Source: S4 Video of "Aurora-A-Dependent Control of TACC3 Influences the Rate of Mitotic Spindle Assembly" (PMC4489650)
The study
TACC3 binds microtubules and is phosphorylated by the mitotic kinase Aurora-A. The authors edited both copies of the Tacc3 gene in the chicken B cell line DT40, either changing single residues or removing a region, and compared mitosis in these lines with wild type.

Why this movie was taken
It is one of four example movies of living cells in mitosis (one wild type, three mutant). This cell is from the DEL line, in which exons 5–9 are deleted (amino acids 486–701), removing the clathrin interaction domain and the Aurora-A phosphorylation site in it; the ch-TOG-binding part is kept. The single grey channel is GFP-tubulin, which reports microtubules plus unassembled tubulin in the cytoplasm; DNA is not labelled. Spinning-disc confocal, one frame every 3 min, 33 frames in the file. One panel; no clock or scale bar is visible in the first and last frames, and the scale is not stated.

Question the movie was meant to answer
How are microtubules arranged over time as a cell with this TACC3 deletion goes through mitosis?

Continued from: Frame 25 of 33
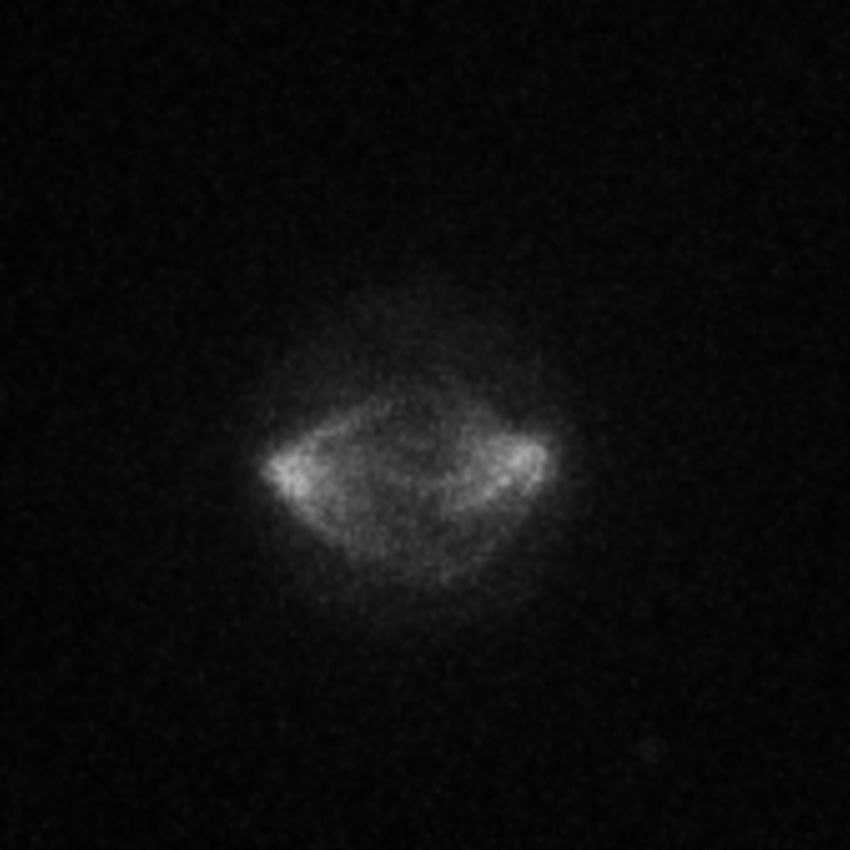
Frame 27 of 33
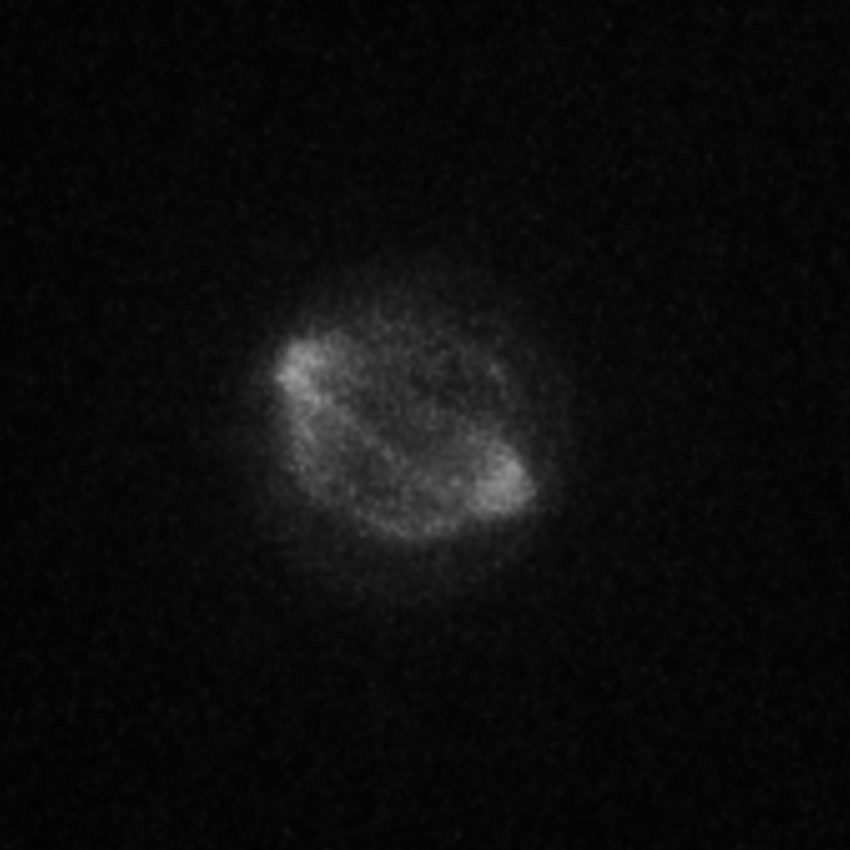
The cell loses the tapered spindle shape it had briefly regained, yet stays bipolar and before anaphase, about 54 minutes after envelope breakdown. Within 3 minutes the wedge of microtubules at one pole opens into separate arms around dim spaces, and the spindle then becomes rounder, with one strongly bowed flank and one faint, patchy flank. The axis hardly turns at first, then swings about 35°, by spindle or whole-cell rotation. The poles dip slightly closer, then return to nearly their earlier spacing, so the pushing and pulling forces that set spindle length probably remain balanced.

A thin bundle now runs inward from one pole toward the opposite half-spindle. It could be an interpolar bundle passing between chromosomes, or a kinetochore fibre. Repeated loosening fits weak crosslinking without the clathrin link, but the rotation also changes the section. With no midzone or furrow, the checkpoint probably still holds the cell.

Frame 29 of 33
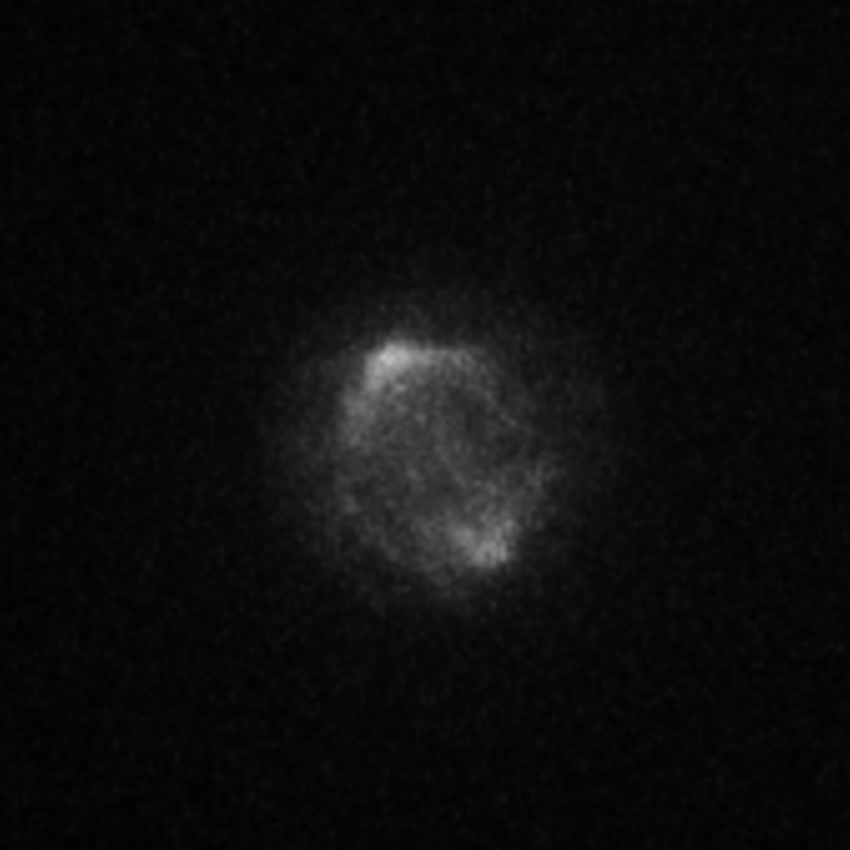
The cell remains before anaphase about 60 minutes after envelope breakdown, with two poles but a more loosely organised spindle. The poles draw about a fifth closer together in projection within 3 minutes, then regain roughly half that distance, while the axis turns steadily by about 35°. Shortening that partly reverses during rotation fits tilting better than spindle collapse, although briefly weaker outward sliding is possible.

One pole first spreads into a hooked cap and sends a thick bundle inward that ends near the middle, as a kinetochore fibre might. Three minutes later that bundle is gone from view, and the pole's arms run around the spindle's edge instead, over a diffuse interior. The bowed bundle along one flank has also faded. Microtubules losing their lateral links, as expected without clathrin binding, could disperse this way, but the overall hazier signal suggests some defocus. With no midzone or furrow, checkpoint signalling remains the likeliest brake.

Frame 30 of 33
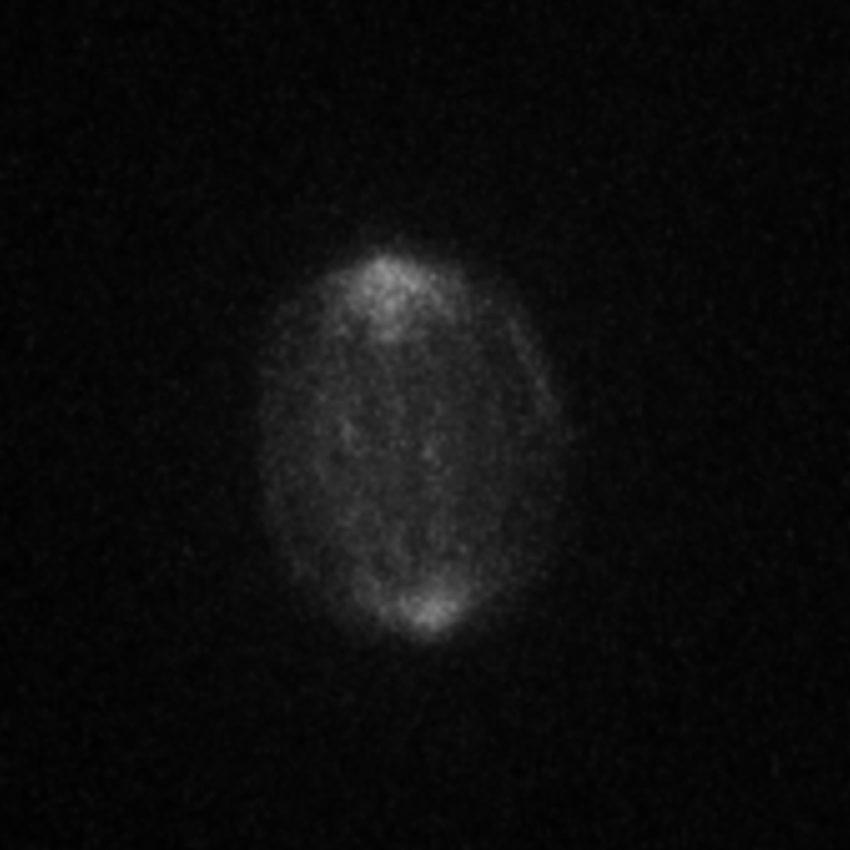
The cell has entered anaphase, about 63 minutes after envelope breakdown. Within 3 minutes the poles move roughly half as far apart again in projection, well beyond the earlier fluctuations, and the cell lengthens along the same axis. Tilt could add to the apparent spacing but would not readily explain both changes, so this is most likely anaphase B, with antiparallel sliding and probably cortical dynein pulling separating the poles.

The thick bundles have shrunk into compact polar caps near the cell's ends, as expected if kinetochore fibres shorten in anaphase A. Faint lengthwise strands between the poles may be an early midzone, and a thin bundle along one flank may be astral or interpolar. No furrow is visible yet.

The checkpoint has therefore probably been satisfied, letting APC/C trigger securin and cyclin B destruction. The loosened spindle 3 minutes earlier was not lasting collapse. TACC3's missing region is not essential for anaphase here, though accurate chromosome segregation cannot be judged without labelled DNA.

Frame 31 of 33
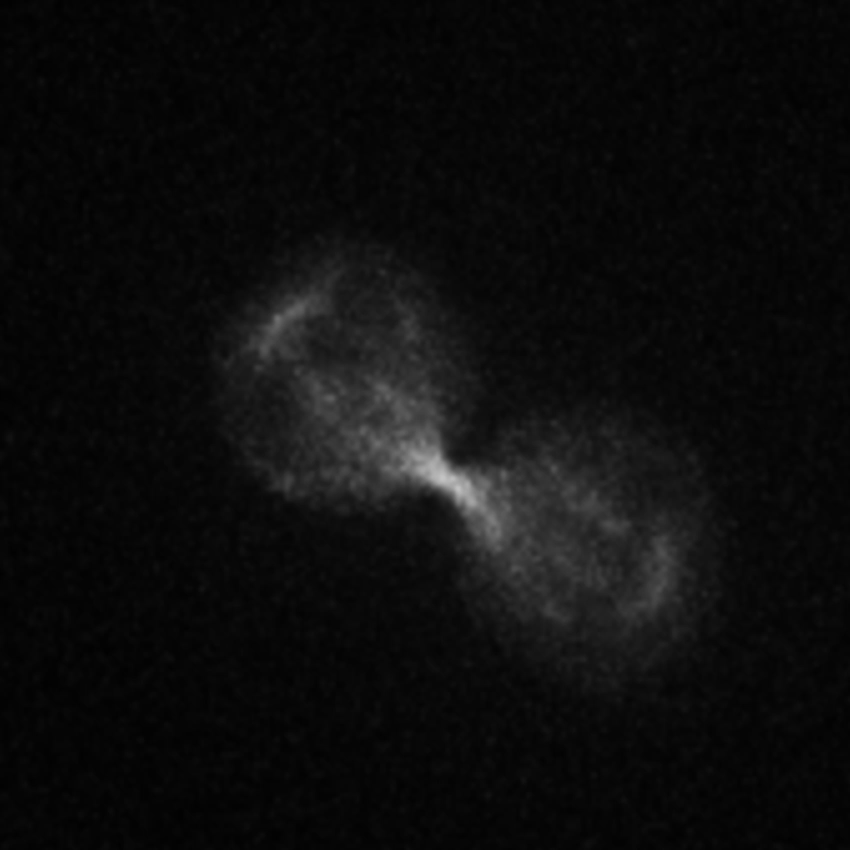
The cell has gone from anaphase to deep cytokinesis within 3 minutes, about 66 minutes after envelope breakdown, confirming the anaphase call. A furrow has cut between two similar-sized daughters, leaving a narrow neck. The poles lie about two-fifths farther apart in projection, so elongation probably continued, although the axis also swung nearly 50°.

Microtubules have shifted from the poles to the midzone: the polar caps are now thin, curved arcs at the far ends, while a dense bundle runs through the neck and frays into both daughters. In other animal cells, PRC1 and KIF4A organise this midzone, and centralspindlin and Ect2 activate RhoA to drive an actomyosin ring; the closing ring probably squeezes the bundle together here. No separate midbody gap is resolved, and abscission has not happened. Dim spaces inside the polar arcs may hold the unlabelled chromosomes.

Midzone bundling and furrowing therefore proceed without TACC3's missing region. In this cell the slow step was reaching anaphase, not leaving mitosis.

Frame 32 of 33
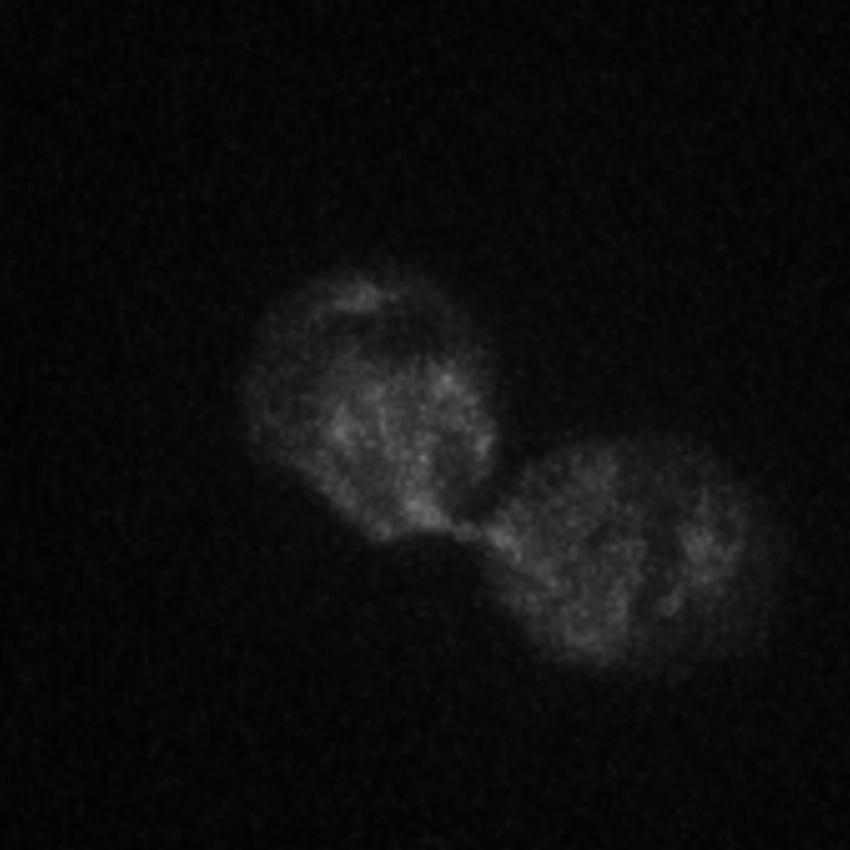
The two daughters are completing furrow ingression and rebuilding their cytoplasmic microtubules, about 69 minutes after envelope breakdown. The dense midzone bundle has become a thin bridge, brighter where it enters each daughter and faint between. This fits an early midbody, with the contracted ring compacting the remaining microtubules, but a bridge partly out of the optical plane would look similar. The daughters still appear joined, so abscission is not shown.

Elongation has stopped: the poles are no farther apart, and the polar arcs are now small patches, probably centrosomal. GFP-tubulin has spread through the neck-side cytoplasm as a mottled network, as expected when falling Cdk1 activity lets spindle microtubules disassemble and an interphase array regrow. In each daughter, a dim band lies between the polar patch and this network, probably the separated chromosomes or a reforming nucleus. Mitotic exit therefore proceeds promptly without TACC3's missing region, though equal chromosome segregation remains untested.

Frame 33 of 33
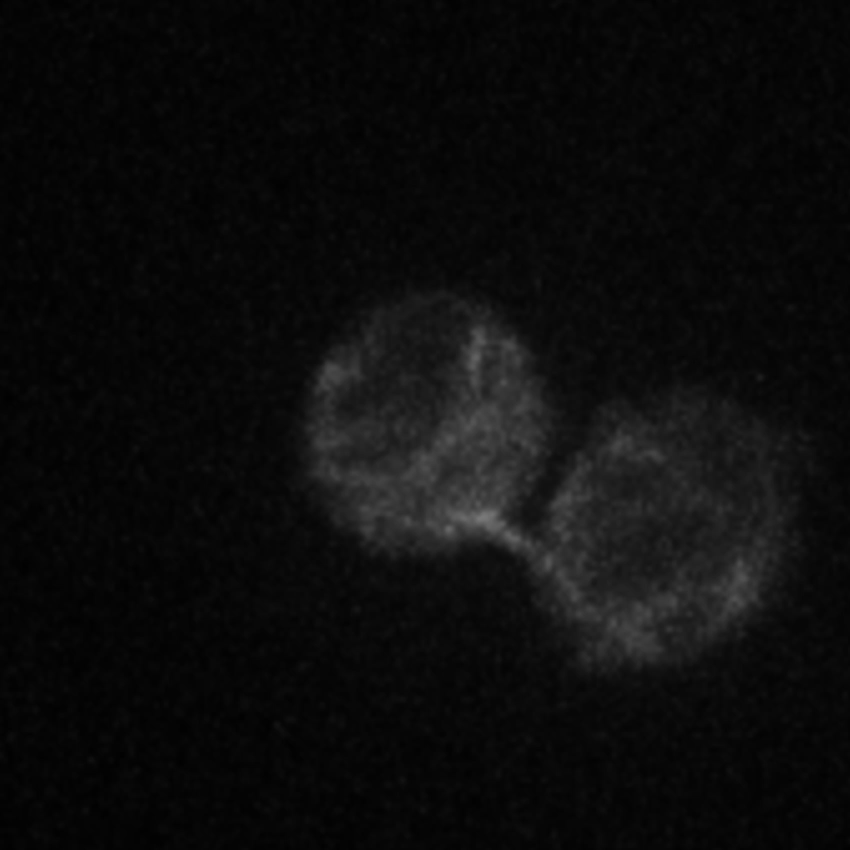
The daughters are in telophase to early G1, rebuilding nuclei and interphase microtubules about 72 minutes after envelope breakdown. The dim band in each has become a broader, rounded region with tubulin around it, most likely a reforming nucleus whose envelope again excludes tubulin, although a change of section could contribute. The mottled network is now smoother, and one daughter has a short bundle beside its nucleus and a separate patch at its edge, perhaps centrosomal.

The daughters are rounder and slightly closer, still joined at one flank by a curved bridge. Its microtubules now look continuous, so the faint middle seen earlier was probably partly out of plane and is weak evidence for a midbody. Abscission is not shown.

Without TACC3's clathrin-binding region, this cell still divided in two, but only after about an hour of shifting, often loosely organised spindle shapes. The wild-type example reaches anaphase about 24 minutes after envelope breakdown, so this cell was slow. That fits weakened kinetochore-fibre support, but one cell of each kind cannot tie the delay or the disorder to the deletion.

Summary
Dividing cells turn a radial microtubule array into a bipolar spindle, which centrosomes, motors and crosslinkers hold in shape until chromosomes are attached and the checkpoint allows anaphase. This DT40 cell began in late G2 or prophase, with tubulin largely excluded from its nucleus. Two asters were clear by 12 min. By 21 min the envelope had almost certainly broken down, as microtubules crossed the former nuclear region and cytoplasmic tubulin dimmed. Scattered bundles merged into an irregular mass at 33 min, then a clearly bipolar spindle by 39 min. For just over 40 min the spindle stayed bipolar while its axis swung and its bundles splayed, bowed and regrouped, probably with the checkpoint still active. Between 81 and 84 min, about 63 min after envelope breakdown, the poles separated in anaphase. A deep furrow and dense midzone bundle followed by 87 min. By 93 min two similar-sized daughters, still bridged, were rebuilding interphase microtubules and probably nuclei. (Frame 18 repeats frame 17, so times after it are counted one step shorter.)

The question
The movie answers partly. It clearly shows the sequence: asters (frame 5), scattered bundles (8), irregular mass (12), bipolar spindle (14), shifting and often loose spindle (15–29), anaphase (30), then midzone and bridge (31–33). In this cell, TACC3's clathrin-binding region was therefore not essential for bipolarity, anaphase or furrowing. The paper's other example movies suggest what is unusual. From envelope breakdown to anaphase took about 24 min in the wild-type cell and 57 min in the other DEL cell, which passed through a multipolar stage, against 63 min here; a delay shared by both DEL cells fits poor kinetochore-fibre support, and clathrin loss activates the checkpoint in human cells (PMC3567983). The wild-type spindle was bipolar 3 min after its first disordered frame and kept a more coherent outline, with fewer splayed arms. But its interior could look as dim, so dimness alone is not evidence of sparse kinetochore fibres. Rotation or depth could still produce some shapes, chromosome alignment and segregation cannot be judged, and four example cells cannot prove the cause.

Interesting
1. Pole spacing stayed within about a fifth while bundles repeatedly reorganised. Spindle length may depend on Eg5, dynein and interpolar microtubules more than on kinetochore-fibre order. Confidence is moderate, because tilt distorts spacing. Track poles in 3D with labelled centrosomes and kinetochores, in wild type and DEL, with and without partial Eg5 inhibition.

2. The axis swung up to about 35° between frames before anaphase. The wild-type spindle swung by similar angles, so this is probably not caused by the deletion. Cortical dynein may pull without stable anchoring, or the whole cell may roll. The swings are clear, their cause is not. Mark the cell surface, confine the cells gently, and deplete LGN or NuMA.

3. After a long wait, the cell went from its last pre-anaphase spindle to a deep furrow with a dense midzone in about 6 min, the same as the wild-type example. This suggests exit machinery stayed fully competent and the hold was upstream, probably at the checkpoint. I am fairly sure of the timing, less of the cause. Image labelled DNA, Mad2 and cyclin B, and inhibit Mps1: rapid early exit would support checkpoint control.

